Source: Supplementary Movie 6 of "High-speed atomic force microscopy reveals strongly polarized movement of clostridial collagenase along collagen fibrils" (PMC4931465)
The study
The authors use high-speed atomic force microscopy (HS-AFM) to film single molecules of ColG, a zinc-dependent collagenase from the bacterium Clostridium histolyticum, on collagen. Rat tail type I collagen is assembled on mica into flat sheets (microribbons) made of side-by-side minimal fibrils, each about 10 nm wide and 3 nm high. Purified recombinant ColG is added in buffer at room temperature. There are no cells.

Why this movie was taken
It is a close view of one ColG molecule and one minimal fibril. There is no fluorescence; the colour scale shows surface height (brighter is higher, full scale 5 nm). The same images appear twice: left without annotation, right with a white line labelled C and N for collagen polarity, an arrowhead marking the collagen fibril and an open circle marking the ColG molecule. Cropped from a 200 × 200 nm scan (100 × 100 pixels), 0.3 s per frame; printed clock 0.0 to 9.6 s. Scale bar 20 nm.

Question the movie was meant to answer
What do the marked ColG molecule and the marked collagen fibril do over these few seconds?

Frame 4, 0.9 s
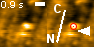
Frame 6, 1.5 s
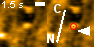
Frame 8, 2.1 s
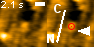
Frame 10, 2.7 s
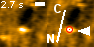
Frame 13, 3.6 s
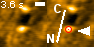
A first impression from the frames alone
The collagen-loss edge and ColG stall and advance together, always with the loss on the C-terminal side. Seen: ColG stays put from about 0.9 to 2.4 s and the depression's N-ward edge stops just behind it. ColG moves about 7 nm N-ward at 2.7 s and the edge follows by a few nm. Both then stall and move again at 4.2 s, though part of that second move is sheet drift. Established: ColG cleaves triple-helical collagen, and losing the track behind a mover can rectify diffusion. Inference: one bound enzyme moves C-to-N with its motion coupled to collagen removal. This is the movie's central event. It is a single track, and hydrolysis itself is not visible.

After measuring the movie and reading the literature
Collagen dip trails a stepping collagenase, already reported
In the one event measured, a collagen-cutting enzyme moves stepwise along a fibril and the surface behind it deepens, as the authors already show, but the step-by-step match between enzyme and edge comes largely from the enzyme's own bump hiding the edge of a dip that was there before.

The test this claim most needs, a repeat with the fibril edge visible beside the enzyme, could not be run: this is one molecule, its edge lies under its own image, and 0 of 3 other marked N-ward runs in Movie 3 left so clear a trough.

A collagenase that destroys its own track should leave a trough behind it. The first reader saw this in one ColG: it stalls, steps toward the collagen N terminus, and the edge of a depression follows.

The sequence is there. This movie is an exact crop of Movie 3, which let me measure against the whole sheet. ColG holds still from 0.9 to 2.4 s, steps about 9 nm N-ward at 2.7 s and about 6 nm at 4.2 s. The edge shifts about 6 nm both times, and the loss is always C-terminal. The reader blamed drift for part of the second step, but drift changes by less than 1 nm at either step.

The coupling is weaker than it looks. The trough lies about 10 nm behind the enzyme centre, roughly the half-width of the enzyme's image. Before this molecule arrived the fibril already carried a shallow dip. A moving bump on that unchanged surface gives a step correlation of 0.66 to 0.94, against 0.73 to 0.76 observed, and predicts the first edge step at mid-height: -3.3 nm against -3.1 nm. In five backward slips the edge slips back too, which loss alone would not do. Over the whole movie the correlation vanishes at the two lowest contours.

Real lowering remains. For the second step the static surface predicts -1.7 nm, and the edge reached +5.6 nm. Fixed stretches fell by 0.6 to 0.9 nm as ColG passed. Yet within seconds of its leaving they had refilled to about 0.24 nm below their early level, so rearrangement may be a large part. Hydrolysis is not visible, and other particles occupied this spot earlier.

With chelator, 0 of 11 tracked molecules showed such a run with a growing trough, although that tracking was approximate.

The paper already owns the event. Figure 5d shows removal of a fibril by one ColG, Figure 4 the polarity, and the text infers coupling from ensemble rates and reports that zinc chelation abolishes sliding and degradation. Ratchets driven by track loss are known for MMPs and chitinase, and N-ward processive cleavage is proposed for ColH. What is left is an edge trace and a caution. Verdict: real event, already reported; step-for-step coupling not demonstrated.

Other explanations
1. Static dip uncovered by a moving bump. FOR: reproduces the first step at mid-height, the backward slips in kind and the correlation. AGAINST: second step (+5.6 v -1.7 nm) and fixed-window drop. Whole story 0.1; source of most of the step correlation 0.8.
2. Fibril displaced or rearranged sideways rather than removed. FOR: refilling to within about 0.24 nm of the early level; the paper reports rearrangement. AGAINST: the paper's chelator control for degradation, which does not test this single event. Contributor 0.45; whole story 0.15.
3. Sheet drift or height levelling. AGAINST: drift change under 1 nm at both steps; flanks at left -12 (1.47-1.70 nm) and right +9 (0.88-1.32 nm) stayed well above the trough. FOR: right +14 fell slowly, 1.78 to 1.25 nm, which limits claims about later net loss. 0.05.
4. Other ColG molecules did the cutting. FOR: bright particles sat at this spot in Movie 3 f28-45, others stayed at the C-ward end, and the dip predates the marked molecule. AGAINST: deepening occurs as the marked molecule passes. Contributor 0.4; whole story 0.1.
5. Burnt-bridge rectification v power stroke: cannot be separated at 0.3 s and 2 nm/px with one track.

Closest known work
PMC4931465 (source, opened): nearest; same event, polarity and inference of coupled movement and removal. What is left is only the edge trace and the caution about bump-masking. PMC13284217 (opened, passages): cryo-EM of the related ColH, N-terminal triplet-by-triplet translocation; cites HS-AFM catalysis-coupled movement; no edge dynamics in passages read. PMC3164694 (opened, passages): MT1-MMP and MMP-1 as burnt-bridge ratchets on collagen; different enzymes, no topography of loss in passages read. PMC6145945 (opened, passages): chitinase A burnt-bridge ratchet, naming collagenase as another case; different substrate, finer steps. PMC11852755 (opened, no match for ColG or collagenase). PMC11032491 (abstract only): ColG activator domain unwinds collagen.

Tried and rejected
Drift as the cause of the 4.2 s step, the first reader's caveat: rejected. Lagged coupling: no positive lag in f4-25 (edge-later about -0.4, edge-earlier about 0). Step correlation as proof of coupling: rejected, the static null reproduces it. First structure-tensor axis (31 deg) was off the fibril direction; replaced by a projection-variance axis (22 deg, still steeper than the printed polarity line). Frames 26-27 down-weighted because ColG is barely visible. Green, blue and cyan tracks in Movie 3 gave no clean pit. Circle detection failed twice before a ring filter worked; positions are approximate, and Movie 4 was not corrected for its moving display border, which weakens that control. Not run: Movie 7 (MMP-1), and any measurement in Movie 5.

